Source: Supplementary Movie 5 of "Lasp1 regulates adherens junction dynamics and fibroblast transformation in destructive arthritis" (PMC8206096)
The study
The authors work with fibroblast-like synoviocytes (FLS), the fibroblasts of the joint lining, from mice that overexpress human TNF (hTNFtg) and develop a destructive arthritis resembling rheumatoid arthritis. They compare hTNFtg FLS with hTNFtg FLS lacking the Lasp1 gene, and test what Lasp1 does in cell migration and cell-to-cell contacts.

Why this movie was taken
It shows the hTNFtg FLS that still have Lasp1; a companion movie shows the Lasp1-deficient cells. The cultured cells carry a lentiviral β-Catenin-Halo construct, labelled with the fluorescent TMR ligand 15 min before imaging. β-Catenin is a component of cadherin-based cell-to-cell contacts (adherens junctions). Single panel in greyscale; brighter means more labelled β-Catenin. Live confocal imaging at 37 °C, stated as one image every 5 min for an hour; the file has 17 frames, slightly more than that implies, so exact timing is unsure. No clock or scale bar is visible in the frames.

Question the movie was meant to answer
Where is β-Catenin in these cells, how is it arranged where neighbouring cells meet, and does this change over time?

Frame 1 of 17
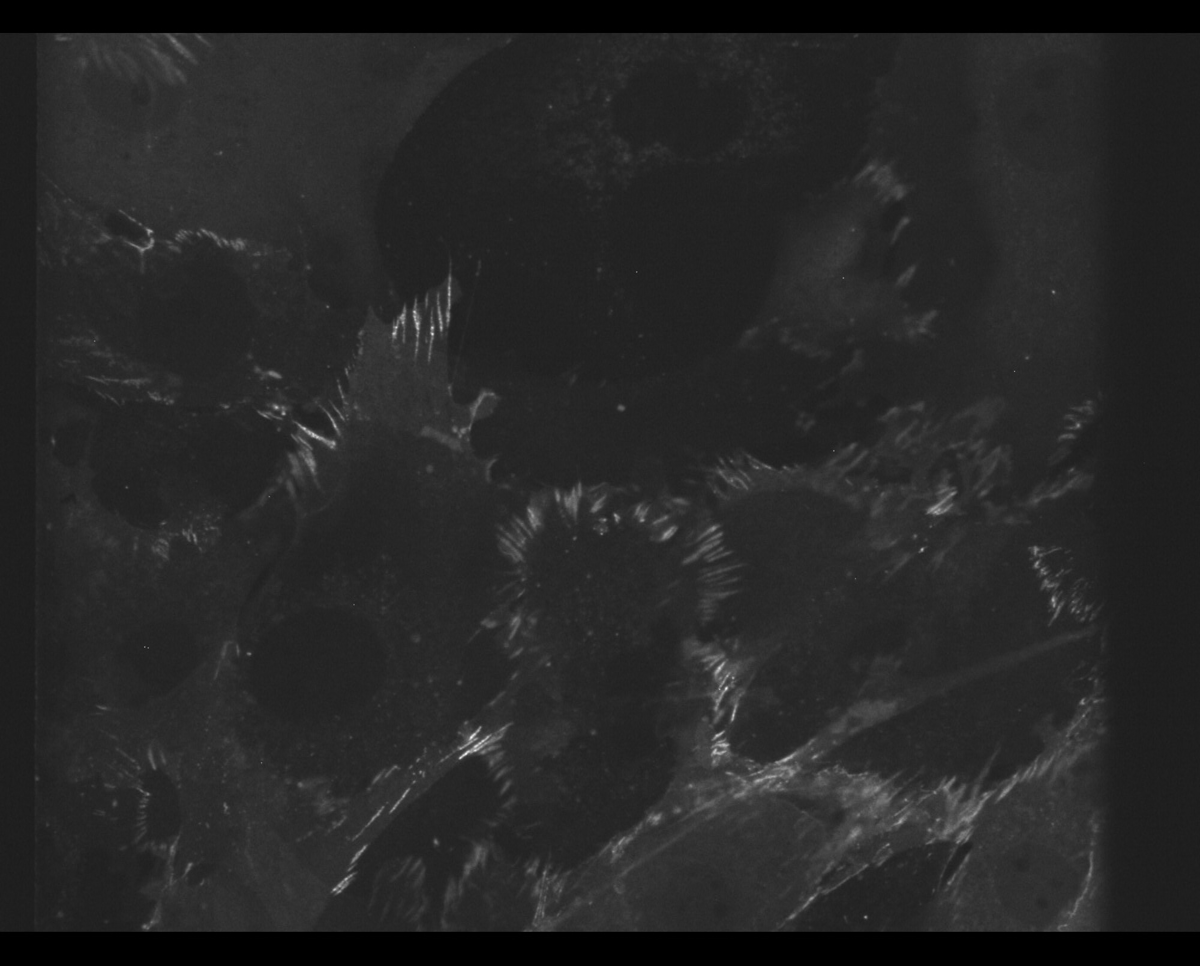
These arthritic synovial fibroblasts are holding on to one another through many separate, finger-like adherens junctions rather than one continuous belt. In synovial fibroblasts generally, cadherin-11 is prominent (PMC4451296), and N-cadherin junctions are also reported (PMC11928650). A cadherin's tail binds β-catenin, which recruits α-catenin and so couples the contact to actin. In endothelial cells, punctate junctions under tension meet actin bundles end-on, while calmer linear ones lie along parallel actin (PMC4661603). Here β-Catenin-Halo sits in rows of short parallel streaks, roughly perpendicular to the cell edges. They fringe the rounded end of the central cell on its neighbour-facing sides, which suggests overlapping margins under tension, though actin is not labelled. Elsewhere, along the slender processes below it, the streaks run longer and nearly parallel to the borders, probably where cells slide past or pull along each other.

The cytoplasm holds only a faint diffuse pool with scattered puncta, and the oval nuclei are no brighter than it, mostly somewhat darker, so there is no sign of strong nuclear β-catenin, the form linked to Wnt signalling. Cells differ in overall brightness, probably through uneven lentiviral expression, so a dim border need not lack junctions.

Lasp1 is an actin-binding adaptor, present in these cells. The movie asks whether this striped arrangement persists or is remodelled as the cells move; one frame cannot tell.

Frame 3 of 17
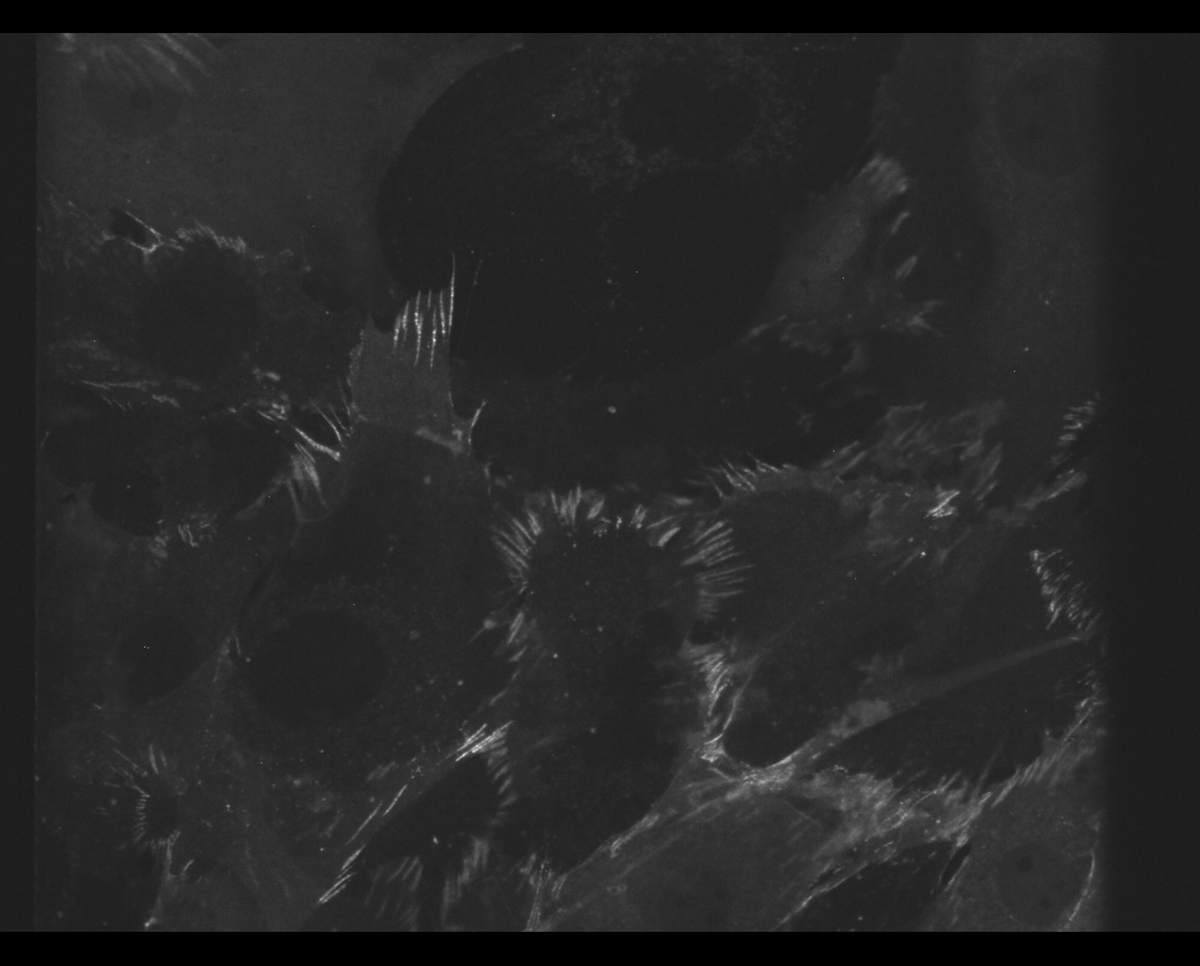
The fibroblasts keep their striped contacts in place while remodelling individual streaks within them, over what is nominally about ten minutes. On both shoulders of the central cell, the β-Catenin streaks lengthen step by step, fanning outward over the neighbours, whereas those along its blunt end mostly hold position. Lengthening in the streaks' own direction fits cadherin-catenin complexes being added or drawn out along pulling actin bundles, or the two cell margins shifting so that their overlap widens; β-Catenin alone cannot separate these. A focus change is less likely, because nearby streaks stay equally sharp.

Above and to the left of this cell, a neighbour's small marginal lobe bordering the dark cell collapses into a thin spike by the second frame and stays that way, probably a local retraction that leaves a strand still attached. The long streaks along the slender process below barely change, so remodelling is local and no contact has visibly come apart.

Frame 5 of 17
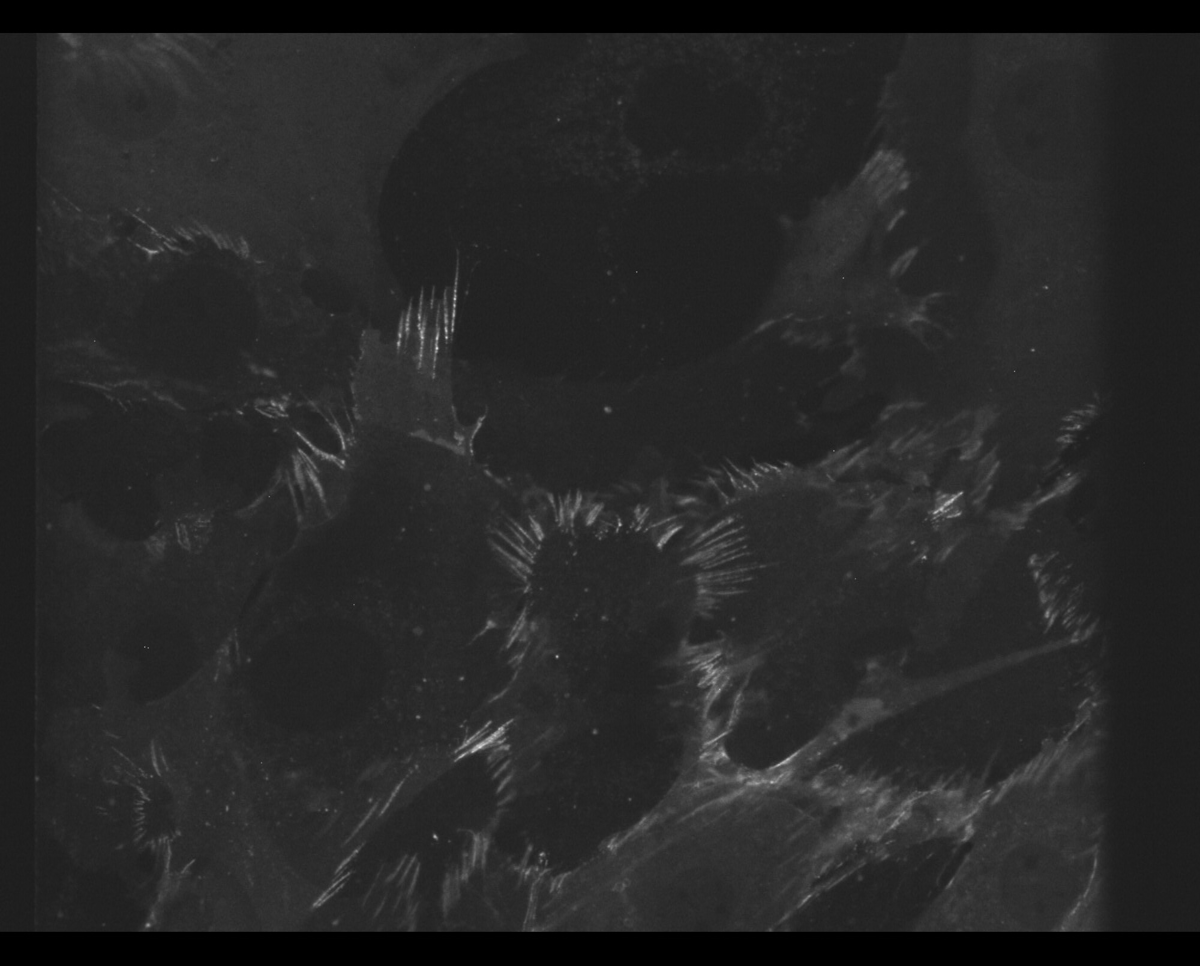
The fibroblasts keep remodelling their contacts locally, with little net movement of the cell bodies. On the central cell's side facing its neighbour, the β-Catenin streaks lengthen a little further and stand out as separate spokes, continuing the outward growth noted before; those along its blunt end still hold position.

Just below that fan, the contact changes differently. Its compact band of streaks separates over both steps into oblique streaks and strands, and a slit between two strands widens. The cells probably pull apart locally there while β-catenin-rich strands still bridge the opening, though a redrawn membrane overlap could look similar. In contrast, a small dark gap beside the junctions near the upper left shrinks, probably as a cell margin spreads over it.

Opening and closing at separate sites suggest locally controlled tension and protrusion, not coordinated loss of adhesion. β-Catenin alone cannot show the forces or Lasp1's part.

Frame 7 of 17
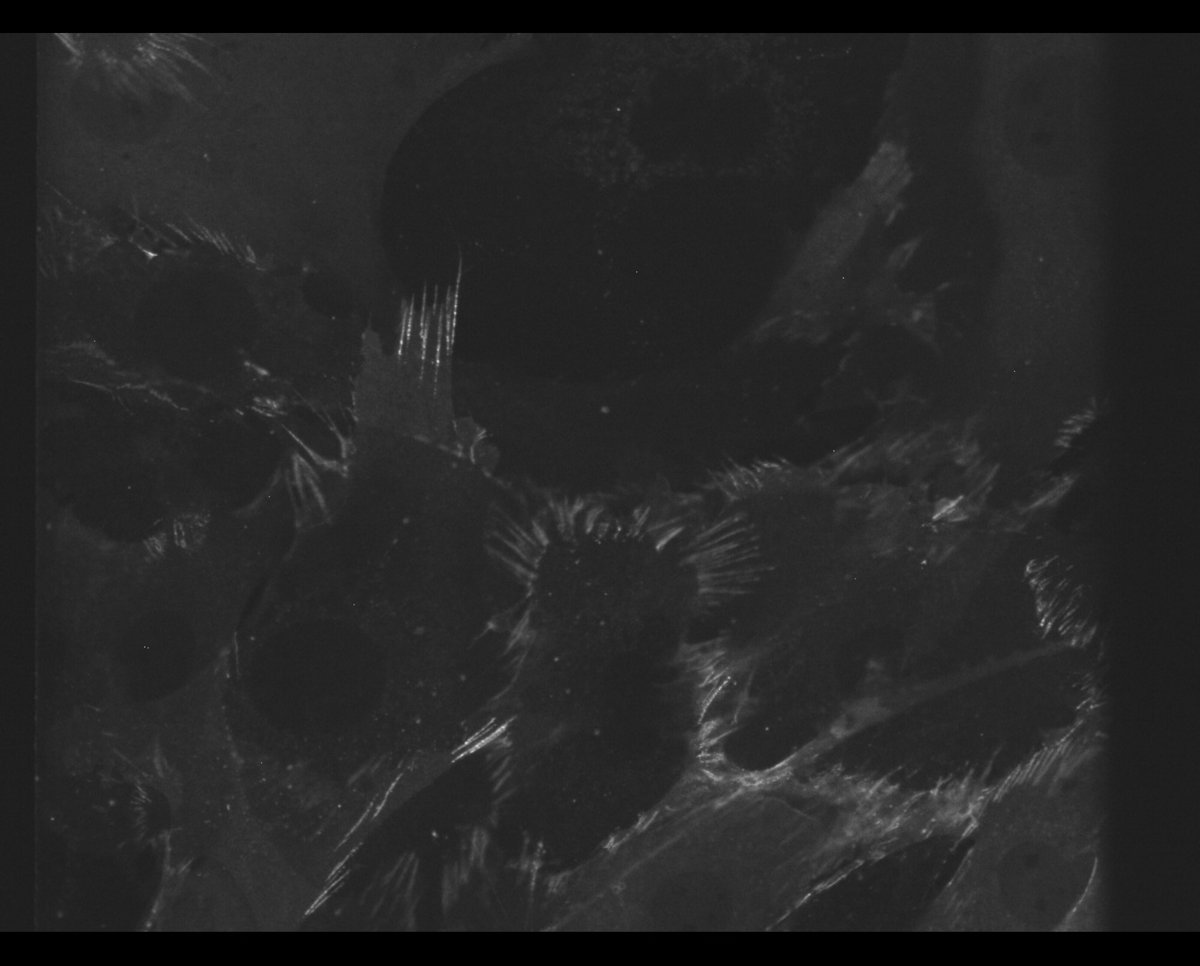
The fibroblasts keep their main contacts while continuing to reshape individual margins. The clearest change reverses an earlier one: beside the dark cell, the thin spike left by the collapsed lobe broadens in the intermediate frame, then becomes a small rounded lobe with a bright rim. The margin is probably protruding again from an anchored strand, driven by actin assembly, so the earlier retraction was temporary.

Below the central cell's fan, one strand bordering the slit becomes a brighter, beaded line while its partner fades. β-Catenin or load may be shifting between bridges as the cells pull, although strand movement would look similar. The fan itself has largely stopped lengthening, and the parallel streaks above the re-formed lobe persist, so stable and changing junctions coexist within one cell group.

Streaks sharpen at the upper left as others soften at the upper right, mostly in the last step; a focus shift is likely, so I would not read these as junction gain or loss.

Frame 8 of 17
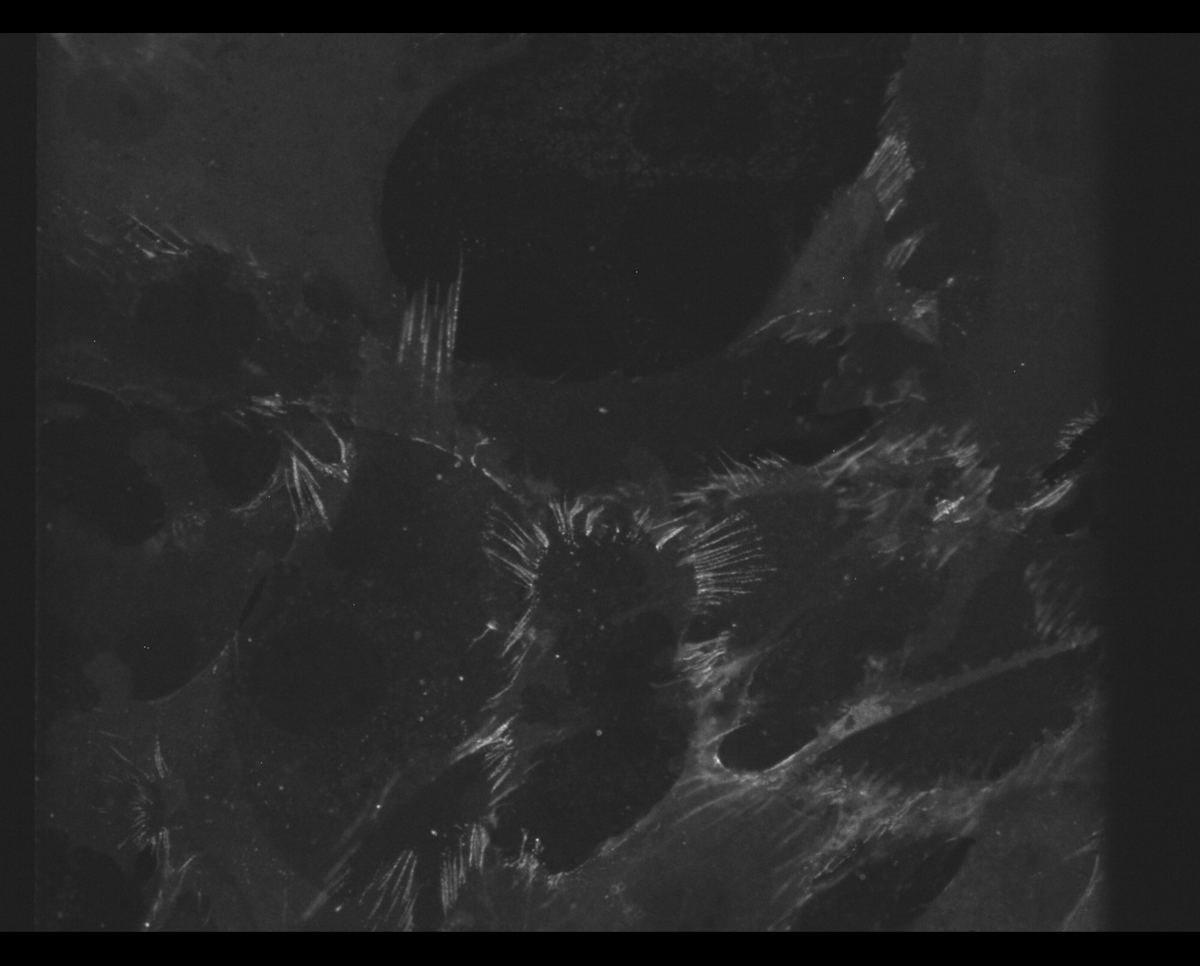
The fibroblasts keep their junctions through a step in which the focal plane has shifted, so few of the apparent changes can be called remodelling. Below the central cell's fan, the bright beaded strand beside the slit is no longer visible, and the gap below is lined by a smooth, concave rim enriched in β-Catenin. The strand could have let go or merged into the margin. It could equally lie just outside the plane now imaged: short streaks below it blur at the same time, while those just above it stay crisp. One frame cannot decide, and I would not call it a release.

The small lobe beside the dark cell is also not clearly lost. Its hooked, β-Catenin-rich strand is sharp, and a faint, blurred sheet still spreads from it over the dark cell, so the re-protrusion noted before may be continuing.

The fan's spokes keep their layout but now resolve into rows of dots, consistent with separate cadherin-catenin clusters along each finger. Much of this sharpening is probably focus, since junctions sharpen near the upper right and below the central cell but blur at the far right and along the lower-left process. I would not read those changes as recruitment or loss.

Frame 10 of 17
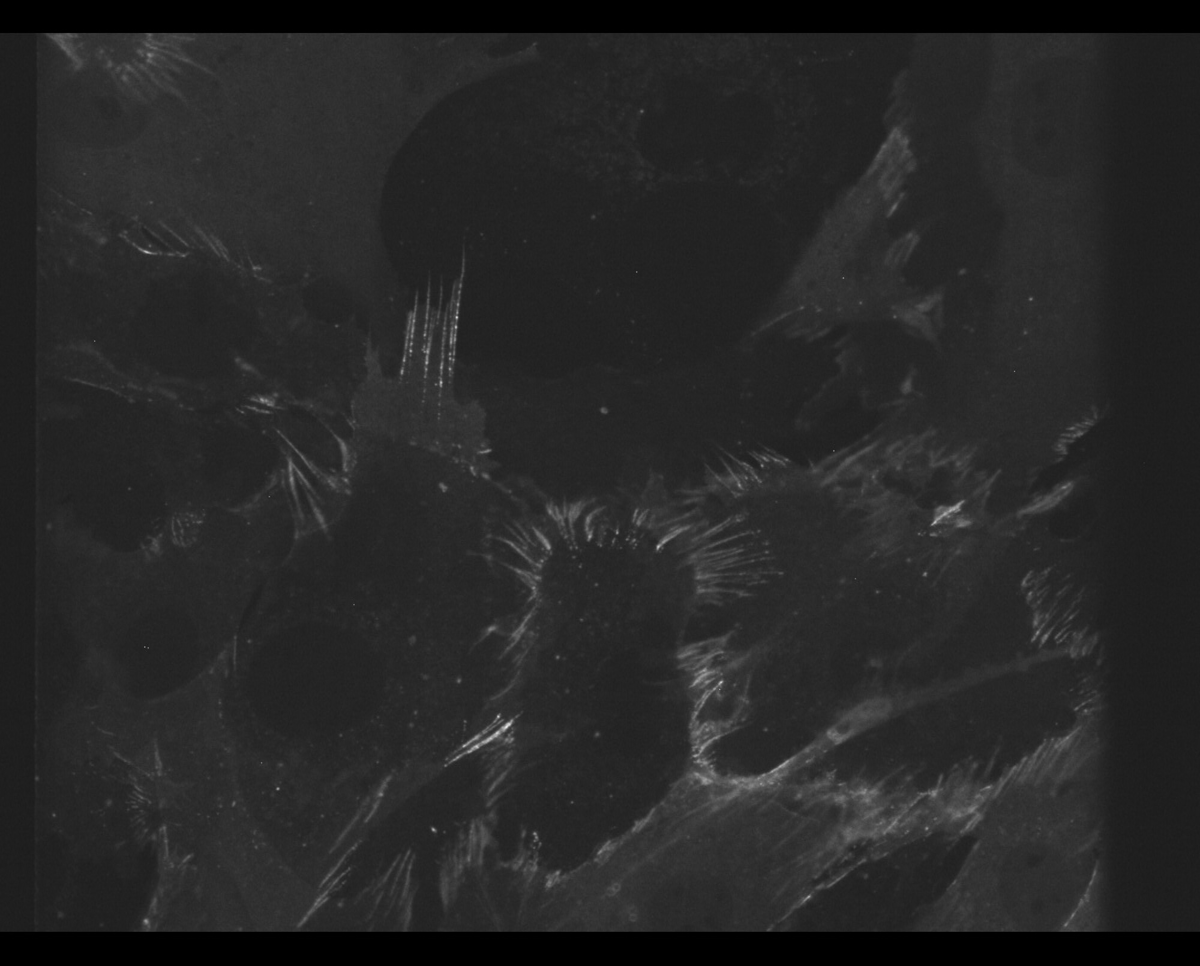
The fibroblasts are extending new membrane beside junctions that stay anchored. Below the long parallel streaks on the large dark cell's border, a neighbour's sheet widens slightly at first, then forms a broad lobe with a ragged front reaching the former hooked strand. Actin-driven protrusion is the likely cause. The β-Catenin streaks above it persist, now as long rows of dots, so the cell spreads without visibly giving up its grip.

To the right of the fan, a small dark opening appears within the overlapping margins and remains, while the bright cluster beside it condenses into a bar, perhaps as the cells part locally and streaks merge.

Under the fan, the beaded strand and the short cross-streaks below it are visible again in the last step, close to where they lay before they faded from view. This contact was therefore probably only out of focus for two frames, not released and rebuilt. The slit beside it has rounded into a small opening still framed by strands, so the margins there have shifted modestly while the bridge held.

The fan's spokes persist. The last step includes a focus shift, so the newly crisp streaks at the upper left and far right need not be new junctions.

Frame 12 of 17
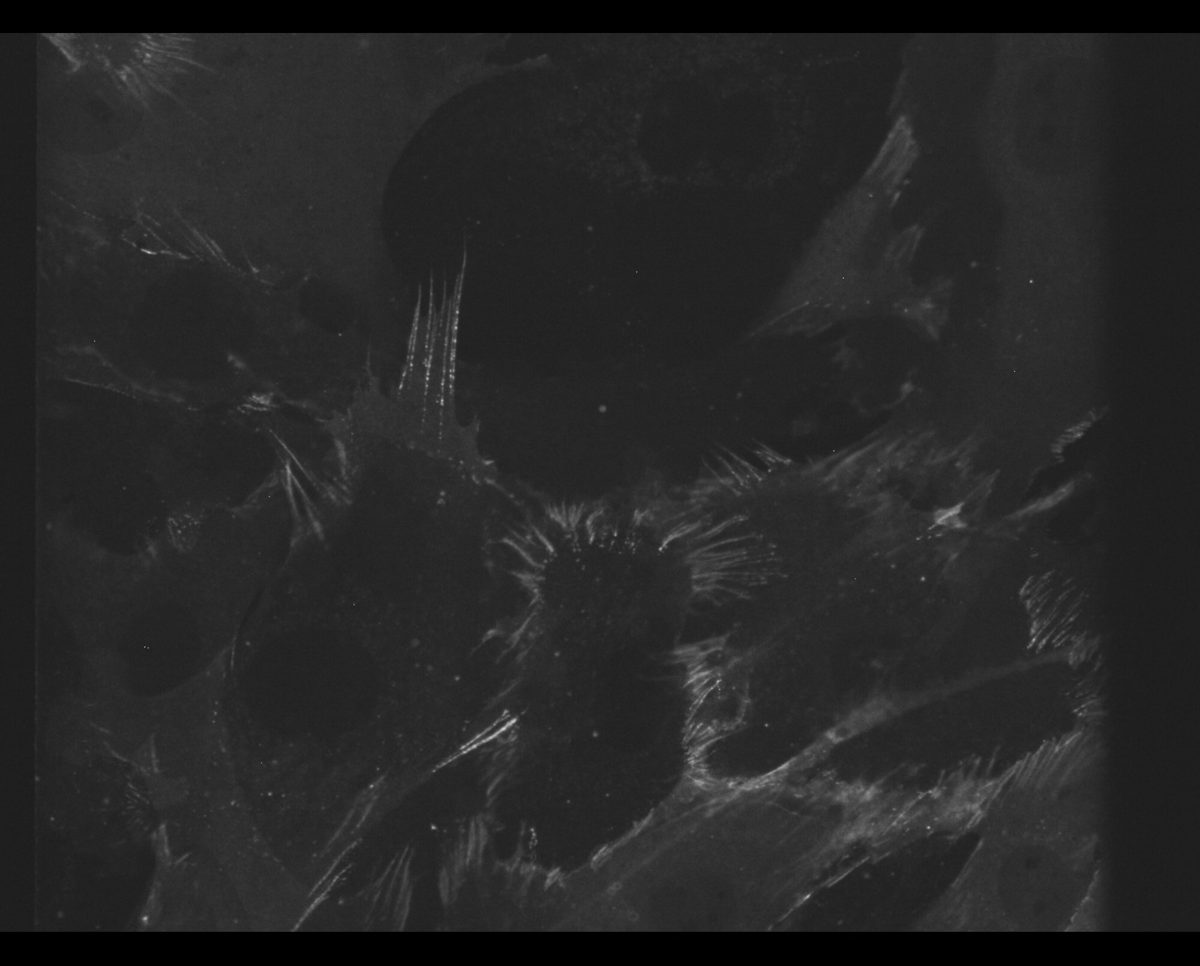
The fibroblasts are redistributing a spreading margin while keeping its junctions anchored. Below the long streaks on the large dark cell's border, the recently extended lobe becomes notched on the side facing the central cell, then draws back there to a concave edge with spikes. Meanwhile its opposite base spreads raggedly over part of the neighbouring dark gap. Actin-driven protrusion on one flank and contraction or loss of attachment on the other would probably explain this. The β-Catenin streaks persist as rows of dots and lean only slightly, so this quick reshaping of the sheet leaves the contact in place.

On the central cell's lower flank facing this same neighbour, the paired bright streaks converge into a slimmer, slightly longer wedge, perhaps as tension draws the clusters together. The fan and blunt-end junctions hold their layout, and the loop beneath the fan remains open. These arthritic cells thus combine a durable junction pattern with mobile edges; this movie alone cannot attribute that to Lasp1.

